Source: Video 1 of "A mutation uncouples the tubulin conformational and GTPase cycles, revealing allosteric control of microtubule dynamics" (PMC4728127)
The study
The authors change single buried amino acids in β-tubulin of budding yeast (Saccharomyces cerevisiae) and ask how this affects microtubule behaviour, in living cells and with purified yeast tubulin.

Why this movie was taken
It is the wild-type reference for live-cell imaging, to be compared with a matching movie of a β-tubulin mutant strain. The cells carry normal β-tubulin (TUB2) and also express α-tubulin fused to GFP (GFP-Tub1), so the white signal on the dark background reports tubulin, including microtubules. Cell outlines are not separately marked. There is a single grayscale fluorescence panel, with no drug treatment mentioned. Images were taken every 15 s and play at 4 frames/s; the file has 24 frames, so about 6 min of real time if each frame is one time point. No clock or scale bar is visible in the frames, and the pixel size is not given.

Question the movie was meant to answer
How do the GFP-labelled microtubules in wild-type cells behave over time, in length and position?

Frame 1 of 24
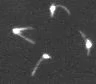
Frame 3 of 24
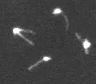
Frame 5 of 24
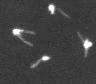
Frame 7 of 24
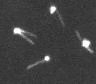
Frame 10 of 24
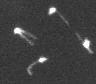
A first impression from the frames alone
Wild-type-labelled astral microtubules persist for about 6 min with no clear catastrophe; strain labels may be exchanged. Seen: every main astral fibre present in frame 1 is still present in frame 24. The long single fibre spans a similar distance from focus to tip at the start and end, and no fibre shrinks back to its focus. Known: wild-type yeast astral microtubules usually undergo several growth and shrinkage episodes in this time, and long persistent ones are described for stabilising β-tubulin mutants. My earlier notes found the companion movie labelled T238A more dynamic and with more cytoplasmic haze, as expected if more tubulin is unpolymerised. T238A would be expected to stabilise microtubules. Inference: the two movies may be exchanged in the archive. Other explanations are selection of long fibres, a particular cell-cycle stage, bundles hiding single-filament loss, or shortening missed at 15 s sampling. The persistence is clear; the exchange is a hypothesis from very few cells.

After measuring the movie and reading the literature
Stable "wild-type" microtubules come from swapped movie labels
In the movie captioned as normal yeast, all 6 clear microtubule fibres persist for about six minutes, but the paper's own Figure 1B shows this very field labelled as the stabilising tubulin mutant, so the captions of the two movies and the figure labels are exchanged and nothing new about normal cells is shown.

Yeast astral microtubules normally grow, collapse and regrow within a minute or two. The first reader noticed that in this movie, captioned wild type, they do not, and guessed that the two strain labels were exchanged. Both parts hold up. One test cannot be run: nothing in the pixels proves which strain was filmed.

What is seen is persistence. Of 6 clear fibres in four cells, 0 of 6 return to their focus in 5.75 min. The top fibre stays at 20.1-23.4 pixels, about 3 um, and the long bottom fibre ends near its starting length. The fibres pivot and curl and frames are not repeated. Two measurements pull the other way. The bottom fibre looks short in frames 5-6; it is then brighter per pixel, so I infer tilt, though frame 6 also has the lowest summed signal. Short stubs beside the foci come and go, so the claim covers only the clear fibres.

The same tracer finds collapse where it exists. In Video 2, captioned as the stabilising mutant T238A, 3 of 5 initial fibres vanish into their focus, one at about 2.2 um/min, and a fourth falls from 30 to 10 pixels and regrows (seen).

Figure 1B settles the labels. I read the foci and fibre tips from its two panels and correlated them with every frame. The panel labelled T238A matches Video 1, frame 24 (0.846, against at most 0.199 in Video 2). The panel labelled wild type matches Video 2, frame 30 (0.680, against at most 0.098 in Video 1). The captions say the reverse, so figure and captions conflict for 2 of 2 panels.

Which side is wrong is inferred. The figure is favoured: its table gives 0.71 catastrophes/min for wild type and fewer than 0.003 for T238A, the text calls T238A microtubules static, purified T238A microtubules shrink about 100 times more slowly, T238S is also static, and other wild-type yeast shows about one catastrophe per minute. At the paper's wild-type rate, Video 1 should show about 24 catastrophes. Fibre length does not help: the movies average 2.59 and 2.33 um, a far smaller gap than the paper's averages. Dimmer cytoplasm in Video 1 is confounded by display scaling.

Hyperstable T238A microtubules are the paper's own result. What is left is a caption error, with no correction found. It matters to anyone reusing Video 1 as a wild-type reference; who made the exchange is unknown.

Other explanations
1. Captions right, Fig 1B panel labels reversed: about 0.02. For: the small length difference between movies does not discriminate. Against: purified T238A has fewer catastrophes and about 100-fold slower shrinkage (Fig 1E); T238S also <0.008 catastrophes/min in cells (Fig 6B); another laboratory's wild-type yeast has about 1 catastrophe/min.
2. Wild-type cells that look stable through stage, selection or bundling: under 0.01; does not explain the Fig 1B match.
3. Shrinkage missed at 15 s sampling: may hide brief small events, not large ones, which the same tracer finds in Video 2.
4. Frozen or repeated frames, drift: rejected (fibres pivot and curl).
5. Cell haze as evidence of more free tubulin in Video 2: haze is about 11-24 grey levels above dark background in Video 2 and 2-6 in Video 1, in the expected direction but confounded by display scaling and saturation; not relied on.

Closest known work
PMC4728127 (source; opened, text passages, Figs 1 and 6): same field, same static microtubules, labelled T238A in Fig 1B; only the video caption differs.
PMC6022761 (opened, passages): wild-type yeast astral microtubules, catastrophe 1.00/min, depolymerisation 2.80 um/min; like Video 2, unlike Video 1.
PMC2958848 (opened, passages): wild-type pre-anaphase microtubules, catastrophe 0.047/s and shrinkage 0.57 um/min under different scoring; also dynamic. 
Left as new: only the caption exchange, not found in print; no new biology.

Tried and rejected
First tracer (top-hat threshold) lost faint and hazy-cell fibres; replaced by ridge tracer (a check was a coding error). The figure file was not in the sandbox, so a direct pixel correlation was replaced by the landmark template in a check. Length was tried as a strain marker and failed (2.59 vs 2.33 um). Bottom fibre shortening at frames 5-6 judged tilt. Low values at frames 23-24 judged tracing failures by eye. Haze not relied on. The left cell of Video 2 also has a short thick downward fibre that is intermittently undetected in frames 19-23; not counted as a loss.

